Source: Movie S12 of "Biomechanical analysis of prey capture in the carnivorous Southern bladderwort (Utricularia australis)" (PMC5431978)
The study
The authors film single suction traps (bladders) of this aquatic carnivorous plant together with live planktonic crustaceans, Ceriodaphnia dubia, a natural prey species, to relate the animal's behaviour and movement to the movement of the trap. A leaf fragment with one empty trap is glued to a hollow needle in a small water-filled cuvette, and animals are added by pipette.

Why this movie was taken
It is one of 14 recordings of individual animal-trap encounters (number 12). Wild-type plant and animal, no treatment, no fluorescent marker; greyscale, lateral view through a stereo microscope, single panel. The trap entrance faces left. The trap has antennae and bristles near the entrance, flexible side walls, and a trapdoor bearing trigger hairs, which may be seen through the translucent walls. Recorded at 10,000 frames per second (0.1 ms per recorded frame), played at 10 frames per second. No clock or scale bar is printed; the animal is about 0.47 mm long.

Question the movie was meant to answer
How do the animal and the parts of the trap move, if at all, during the encounter, and when?

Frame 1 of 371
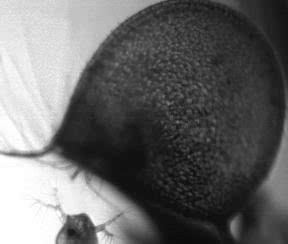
The bladder is a water-filled suction trap. Its thin side walls are flexible, and its entrance is closed by a trapdoor with trigger hairs, framed by antennae and bristles that probably help steer prey toward the door. In Utricularia generally, glands pump water out of the lumen, so the pressure inside falls below that outside and the side walls are drawn inward, storing elastic energy. Touching a trigger hair lets the door buckle and swing inward; the walls relax outward, water rushes in with the prey, and the door closes again, all within milliseconds. At 0.1 ms per frame, the recording can test whether the animal's contact comes before door and wall movement, and how fast the animal is carried.

For now the trap is at rest and the prey is free. The Ceriodaphnia is just outside the entrance, head toward it, its dark compound eye visible and its branched second antennae, the swimming limbs, spread to either side. The body is clear of the short projections at the entrance, which may include trigger hairs, though one antenna reaches close to a bristle. The trap is probably set, but this lateral view shows the side wall face-on, so its inward curvature cannot be judged, and the door is hidden in the dark entrance region.

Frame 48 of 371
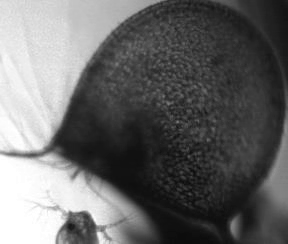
The Ceriodaphnia is swimming toward the entrance under its own power, and the trap has not responded. Over these 4.7 ms its second antennae swing outward and back on both sides, as expected early in a power stroke, when muscles at the antennal bases pull the feathery limbs against the water. The head and compound eye edge toward the door, mostly in the second half of the interval and after the antennae have begun to move, which fits drag-based rowing: thrust builds first, then the body gains speed.

The advance is small and gradual. Suction would probably carry the animal much faster, and here the trap's outline, wall texture and entrance projections all hold still. One antenna still passes close to a long bristle, but the bristle does not visibly bend, so either there is no contact or it is too light to matter. The head remains short of the projections near the door, so no triggering contact is seen.

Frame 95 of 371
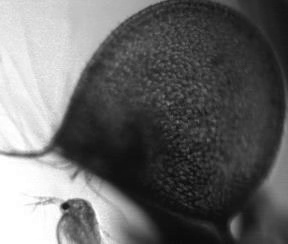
The Ceriodaphnia is still driving itself toward the trap, now well into the power stroke, and the trap stays set and unresponsive. The antenna on the bristle side sweeps back along the body, while the other swings less far and its branches draw together. The head gains ground in growing steps over these 4.7 ms, as expected while the limbs are still pushing on the water.

The animal also turns as it advances: the compound eye shifts from within the head outline to its edge and moves farther than the head tip. This probably reflects a roll or pitch of the body, perhaps from unequal antennal thrust, though that turn could itself make the strokes look unequal.

The backswept antenna has left the long bristle without visibly bending it, so any brush there was not enough to fire the trap. The head is closer to the door projections but still separated from them by open water, and the trap's outline and wall are unchanged, so there is no sign of suction.

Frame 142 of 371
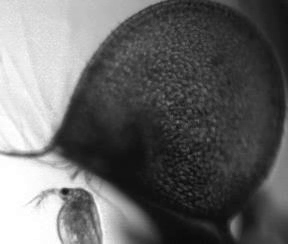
The Ceriodaphnia is losing speed as it nears the door, probably because its power stroke is ending and drag is overtaking the remaining thrust. The head still advances toward the entrance throughout these 4.7 ms, but in shrinking steps, the reverse of the growing steps before. Its visible antenna arches, with the branched tips swinging back toward the body; this could be the last of the active stroke or the flexible tips bending under water load. At this body size, viscous drag brakes a small crustacean quickly once rowing weakens, and water squeezed between head and trap may add resistance.

The turn also continues, with the eye gaining on the head tip until the two are nearly level. The head now lies directly before the short door projections, about an eye's width away, with no contact visible and none of them bending. The slowing argues against suction, which should speed prey toward the door, and the trap's outline and wall remain still.

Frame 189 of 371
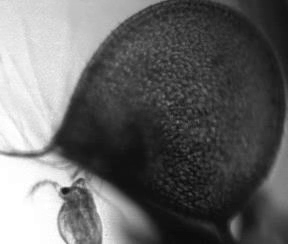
The Ceriodaphnia has almost stopped, and its antennae have probably begun a recovery stroke that carries a limb toward the door. Its last small advance dies out midway through these 4.7 ms, leaving the eye about where it started, perhaps slipping back slightly at the end. The visible antenna rises into a higher arch with its tips trailing, which suits a limb being drawn forward. The bending in the last note may therefore have been the start of recovery rather than the end of the push.

In the last 1 to 2 ms, a blunt lobe emerges beside the eye and lengthens toward the door. It is probably the base of the other second antenna, folded and coming forward from behind the head. This limb now nearly meets the short projections, possibly trigger hairs, and may overlap one in this side view. None clearly bends, and the trap's outline and wall hold still, so the trap has not fired.

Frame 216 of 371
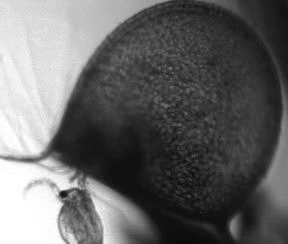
The trap has fired, just after the Ceriodaphnia's forward-swinging limb reached the entrance. The limb, probably the second antenna, unfolds until it meets and overlaps the short projections within the first 1 ms of this 2.7 ms interval, and it stays among them for about another 1 ms while the trap holds still. The head meanwhile slips slightly away from the door, as expected from the drag of a recovery stroke, so the limb, not the head, makes the likely triggering contact.

The first response is at the door. Thin hairs that had stood still beside the long bristle vanish within about 0.1 ms, before any part of the bladder has shifted. They are probably trigger hairs, which sit on the outer face of the trapdoor [PMC4717191] and would be carried inside as it buckles inward. Only 0.2 to 0.3 ms later the outline and wall texture start to move: the bladder tilts about its stalk, bringing the entrance and its antennae toward the animal. The tilt, with a slight spread of the wall-cell pattern, fits side walls springing outward and water starting to rush in.

This order, door then wall, is what a set, door-gated trap should show, although the door itself is not seen. The limb now looks straighter and reaches the dark entrance, perhaps drawn in, but the body has not yet surged forward.

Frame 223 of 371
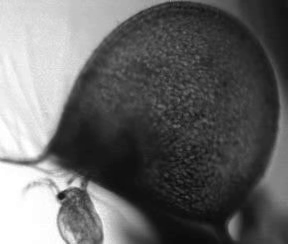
The trap is still releasing its stored elastic energy, and its pull seems to act on the limb at the door before it moves the whole animal. Over these 0.7 ms the bladder keeps moving smoothly toward the prey, its entrance edging outward while the far margin follows. Because both ends shift the same way, this is mostly motion of the whole bladder on its stalk, perhaps its reaction to the inrush, rather than a clear narrowing of its profile. The wall-cell pattern keeps spreading by a small amount, the better sign that the side walls are bulging along our line of sight. The thin hairs at the door are still gone, as expected while it stays open.

The Ceriodaphnia's limb, looped and split at first, gathers into a single short, straight strand running into the dark entrance, as expected if inflow or the door's edge is pulling its branches inward. The body only shifts slightly sideways, in the same direction as the entrance, and the eye tips a little away from the door while the limb side of the head stays close to it. The animal may be pivoting about the held limb. Its inertia and size relative to the opening could explain the lag, but a mechanical grip is not shown.

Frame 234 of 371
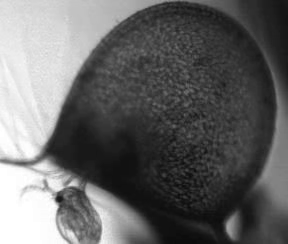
The trap's walls probably keep relaxing outward, but the Ceriodaphnia is still not being drawn in. Over these 1.1 ms the front wall near the entrance and the far margin shift by similar amounts in the same direction, about 15 to 20 µm, steadily and without a jump. The bladder is therefore mainly still being carried toward the prey on its stalk. Its cell pattern also spreads by about another 1 to 2% across the face, which supports the idea that this wall is bulging toward us and the lumen is filling.

The limb at the door stays a short, straight strand of nearly constant length, so it is not visibly being reeled in. The head stays close to the door on that side while the eye tips a little farther away, strengthening the case for a pivot about a held limb. The limb may be caught at the door, with the body too broad to follow quickly, or the inflow may be weak where the body lies. The free antenna's branches separate into a fork, one rising toward the entrance; this could be active recovery or drag from moving water.

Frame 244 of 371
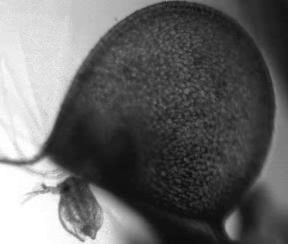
The trap's suction now takes hold of the whole Ceriodaphnia and draws it headfirst into the entrance. The body creeps at first, then speeds up: the eye travels roughly 0.1 mm in this 1 ms, mostly in the second half, with no power stroke to account for it. The limb strand at the door shortens until the head covers its place, and the head's leading edge disappears into the dark entrance.

The pull probably combines pressure on the body, now close enough to obstruct the opening, with drag from the inflow; tension through the leading limb may add to it. The free antenna straightens and trails outward, as expected of a limb towed behind its base, and the body turns so that the eye moves back inside the head outline.

The surge comes over 2 ms after the walls began moving, so the earlier lag was a delay rather than a failed capture. The far margin still retreats slightly and the wall-cell pattern keeps spreading, so the trap is still filling.

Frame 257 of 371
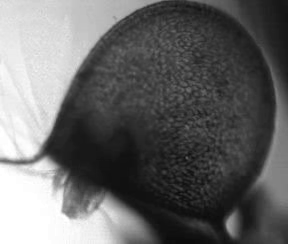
The trap is now swallowing the Ceriodaphnia headfirst, and the eye and then the front half of the body disappear into the entrance within 1.3 ms. The head leads while the rear at first mostly swings sideways; the rear then follows, advancing most in the last 0.2 ms. With the broad carapace filling much of the opening, the pressure difference probably pushes the body like a loose plug, although a tight seal is not shown.

The body also rolls: the two shell edges become nearly symmetrical, then the rear looks blunt and tilted, so part of its apparent shortening is rotation. Uneven inflow or contact with the rim could cause this. The free antenna folds back along the body, its branches bundled, as the base is pulled in first, and the curved hairs beside the entrance straighten.

The bladder's swing toward the prey ends about 0.8 ms into this interval, as the body fills the entrance, and it then eases back: both the far margin and the front wall reverse by several micrometres. A body blocking the opening would cut the inflow and with it the push on the bladder, though elastic pull from the stalk could also turn it. The wall-cell pattern still spreads slightly, so the lumen is probably still filling.

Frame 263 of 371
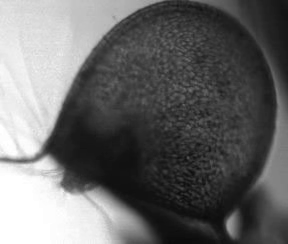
The trap has now taken in nearly the whole Ceriodaphnia, with only the blunt rear of the carapace still outside. The body goes in almost straight, without the earlier sideways swing, so it is probably now guided by the rim of the entrance. The bundled free antenna slides in alongside and is gone from view by the end, pulled in behind its base.

The rear covers about 0.12 mm in the first 0.3 ms, then less than half that in the second. The carapace is probably jamming: friction against the rim or door slows it, and a body that fills the opening also blocks the water. The trap fits this reading. Its wall-cell pattern has stopped spreading and the bladder keeps easing back by several micrometres, both as expected if inflow is throttled. A release that is simply running down, with walls near their relaxed shape, would look much the same in these frames. With the body still in the entrance, the door probably cannot close yet, but it remains hidden.

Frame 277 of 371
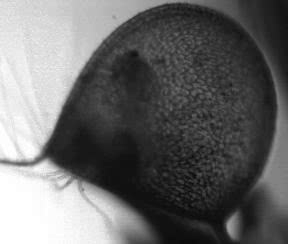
The trap has completed the capture: the whole Ceriodaphnia is now inside, and the water in the lumen is braking it. The rear of the carapace clears the entrance within about 0.3 ms, and just afterward the head, eye leading, shows through the translucent wall. The animal shoots deep into the trap along its front wall at nearly 1 m/s, then slows to about a tenth of that in under 1 ms. Viscous drag and the inflow jet spreading out in the wider lumen probably absorb its momentum. It also rolls, the eye shifting from the edge of the head to its tip, but makes no visible swimming stroke.

As the carapace clears the entrance the bladder lurches toward the outside again, its entrance moving about 20 µm in 0.6 ms after having eased back. The body had therefore probably been plugging the opening, and its passage let the inflow surge once more, so suction was not yet spent. A sudden loss of friction at the rim could add to the jolt. The hairs at the entrance spring back outward once the carapace passes and then hold still. The wall-cell pattern shows no clear further spread. Nothing now blocks the door, but its closure cannot be seen.

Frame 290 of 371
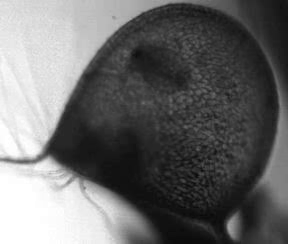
The Ceriodaphnia has stopped travelling into the trap and is now being spun by the water inside. Over these 1.3 ms the eye stays almost in place near the front wall, while the rear swings from the entrance side toward the far wall, turning the body about 60°. The turn is fastest in the first half, then slows. No swimming stroke is visible and the rotation is smooth, so the cause is probably leftover inflow: the jet may curl along the walls as a vortex and push the rear round while the head sits in slower water. Momentum left from entry could add to it, with viscosity damping both. The body also narrows and a dark line appears along it, perhaps the gut, which suggests a roll as well.

The whole bladder edges back slightly and steadily, opposite to its tilt at firing, perhaps as the stalk relaxes now that the pull of the inflow has faded. The hairs at the entrance show no clear sign of fresh inflow, and the door remains hidden.

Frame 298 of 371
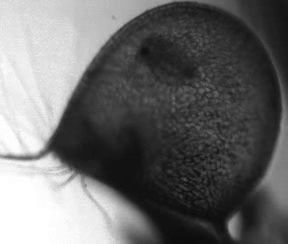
The Ceriodaphnia's end-over-end spin has stopped, and the trap now swings back on its stalk much faster than before. The body's long axis hardly turns in this 0.8 ms, against some 50 to 60° in the previous 1.3 ms, so viscosity has probably drained most of the leftover vortex. The eye, however, shifts around the head outline by about 10° and lies further inside it. This suggests the animal is still rolling about its long axis, with no visible swimming stroke.

The eye also moves away from the front wall, but part of that is the trap carrying it along: the entrance, its hairs and the far margin all move opposite to the firing tilt, which is a tilt of the whole bladder rather than a change in its width. This return runs about three times faster than in the previous interval. Elastic recoil of the stalk probably drives it, but recoil alone would be expected to slow as it runs down, so an outward load on the bladder may have just been removed, perhaps by the inflow weakening. The hairs keep their shape, giving no sign of strong inflow, but the door remains hidden.

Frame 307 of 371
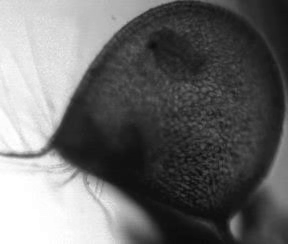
The trap is probably closing its door. From about 0.3 ms into this 0.9 ms interval, thin hairs emerge from the entrance beside the base of the long bristle and lengthen, with two visible by the end. They appear in the place where thin hairs stood before firing and vanished as the trap fired. Loss and return at the same spot is what trigger hairs on the door would do as it buckles in and then springs back. The door itself is not seen, but a bristle merely turned into view by the tilt is now less likely, as the neighbouring hairs barely change. Closure would thus come about 9 ms after opening and well after the prey cleared the entrance. The bladder's fast swing-back slackens as the hairs appear, so inflow may already have been stopping. In U. vulgaris the door can reclose while the walls are still concave [PMC4717191], so closure need not mean the trap is full.

The Ceriodaphnia has nearly stopped turning but still drifts deeper, farther than the trap's continuing tilt would carry it. It shows no clear swimming stroke, so weak residual circulation probably moves it.

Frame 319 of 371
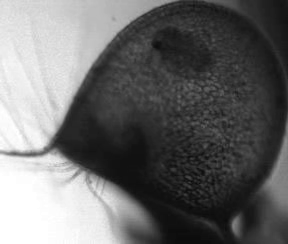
The trap has probably finished closing and is now settling with its prey inside. The thin hairs beside the long bristle keep nearly the same length throughout these 1.2 ms and simply travel with the entrance. The bladder is still tilting back on its stalk, so if tilt alone had brought them into view, they should have kept changing. Their stop, in the position held before firing, favours trigger hairs returned to rest by the door, although the door itself stays hidden.

The Ceriodaphnia drifts only about 0.03 mm, and the trap carrying it along accounts for most of that. The little that remains suggests viscosity has nearly ended the circulation left by the inflow. Its long axis turns only about 4°, but the carapace looks broader and the dark line along it fades, so it is probably still rolling slowly. No swimming stroke is visible, which does not show whether the animal is stunned, injured or simply between strokes.

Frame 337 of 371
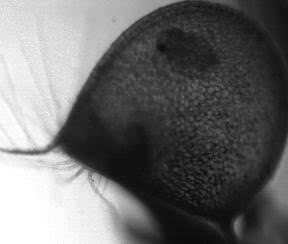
The trap has settled into its post-capture state, and for the Ceriodaphnia the ride is nearly over. Over these 1.8 ms the bladder keeps moving back slowly and steadily on its attachment. The entrance, its antennae and the far margin shift together, with no rapid change in outline, so this is probably the stalk's elastic recoil rather than renewed suction.

The animal moves less than the width of its eye, and the trap accounts for most of that. A small remaining drift away from the upper wall suggests that the inflow's circulation has almost died out through viscosity. The body axis hardly turns, but the eye now sits a little further inside the head outline, consistent with a last slow roll, although the overlying wall also blurs it. No swimming stroke is visible.

The thin strands beside the long bristle keep their length and travel with the entrance, further supporting trigger hairs at rest on a closed door. The door itself remains hidden.

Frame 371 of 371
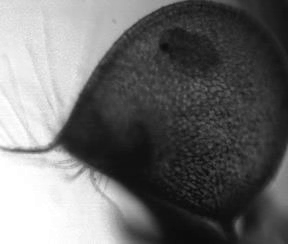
The Ceriodaphnia now rests passively in the trapped water, and the trap comes to rest around it. Over these 3.4 ms the eye moves less than its own width, in the same direction as the bladder's last slow tilt back. The inflow's circulation is therefore probably spent. No swimming stroke or body turn is visible, but a few milliseconds is too short to tell stunned from pausing.

The bladder tilts by less than half a degree, with the entrance antennae and bristles moving with it, and stops partway through, so the stalk's recoil is over. It settles some 50 µm past its position before firing. The hairs near the long bristle keep their length, in line with a closed door that is still not seen.

The movie thus gives an order: limb contact, loss of the probable trigger hairs at the door, wall movement 0.2 to 0.3 ms later, a lag of over 2 ms, entry, then return of the hairs and probable closure about 9 ms after opening. In U. vulgaris, resetting the trap takes about 15 to 30 minutes [PMC4717191]; nothing here shows the walls drawing inward yet.

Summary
The bladder stores elastic energy. In Utricularia generally, glands pump out water, so the walls bend inward behind a closed door until touched trigger hairs release it. Here the Ceriodaphnia rows toward the set trap and almost stops by about 18.8 ms. Its forward-swinging limb, probably a second antenna, reaches the projections at the door by about 19.8 ms. At about 20.8 ms thin hairs at the entrance, probably trigger hairs, vanish, as expected if the door buckles inward. The bladder starts to move 0.2 to 0.3 ms later, jerking toward the prey while its wall-cell pattern begins to spread, as expected of walls bulging outward and drawing water in. The limb is pulled straight, but the body lags until about 23.6 ms, then goes in headfirst and clears the entrance by about 26.5 ms. It enters at nearly 1 m/s, viscosity brakes it, and leftover flow probably turns it 50 to 60° by 28.9 ms. The hairs return from about 30.0 ms, suggesting closure. The bladder swings back until about 35 ms while the prey makes no visible swimming stroke.

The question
The movie answers the question in large part. It clearly shows the animal's approach (frames 1–189), limb overlap (from about frame 195–199), loss of the thin hairs (209), the trap's first motion (211–212), entry (234–266), braking and turning inside (266–290), and the hairs' return (301–307). Entrance antennae and bristles do not visibly help the trap fire; they move with the bladder, and nearby hairs bend as the prey passes. The door is never seen directly, so its opening and closure, about 9 ms apart, are inferred from the hairs. Side-wall bulging is inferred from a spread of the cell pattern by a few per cent, which ends as the body fills the entrance; the outline mostly shows motion of the whole bladder. Trigger-hair contact is inferred from overlap alone.

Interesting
The body lagged more than 2 ms behind the first trap movement, while the limb was drawn straight at the door. The limb may have been caught, or the inflow may have been weak where the body lay. The lag is clear, its cause uncertain. Tracer particles, and limbless or dead prey used to trigger the trap, could separate these.

The bladder's motion seemed to follow the inflow. It jerked toward the prey, eased back as the carapace filled the entrance, lurched outward again as the body cleared it, and swung back fastest just before the hairs returned, ending some 50 µm past its start. Reaction to inflow plus stalk elasticity probably explains this, with the body acting as a plug; the motion is certain, the cause moderately so. Fixing the bladder, or measuring flow at the entrance together with bladder motion, would test it.

The prey turned 50 to 60° inside, without visible strokes, and stayed passive. A vortex probably turned it, though entry momentum could contribute; rotation and looping of prey inside the trap are known from U. inflata [PMC4717191]. I am fairly sure the turn was passive, but unsure whether the prey was stunned. Particle tracking inside transparent traps would test the vortex; filming for seconds and recovering prey would test for injury.

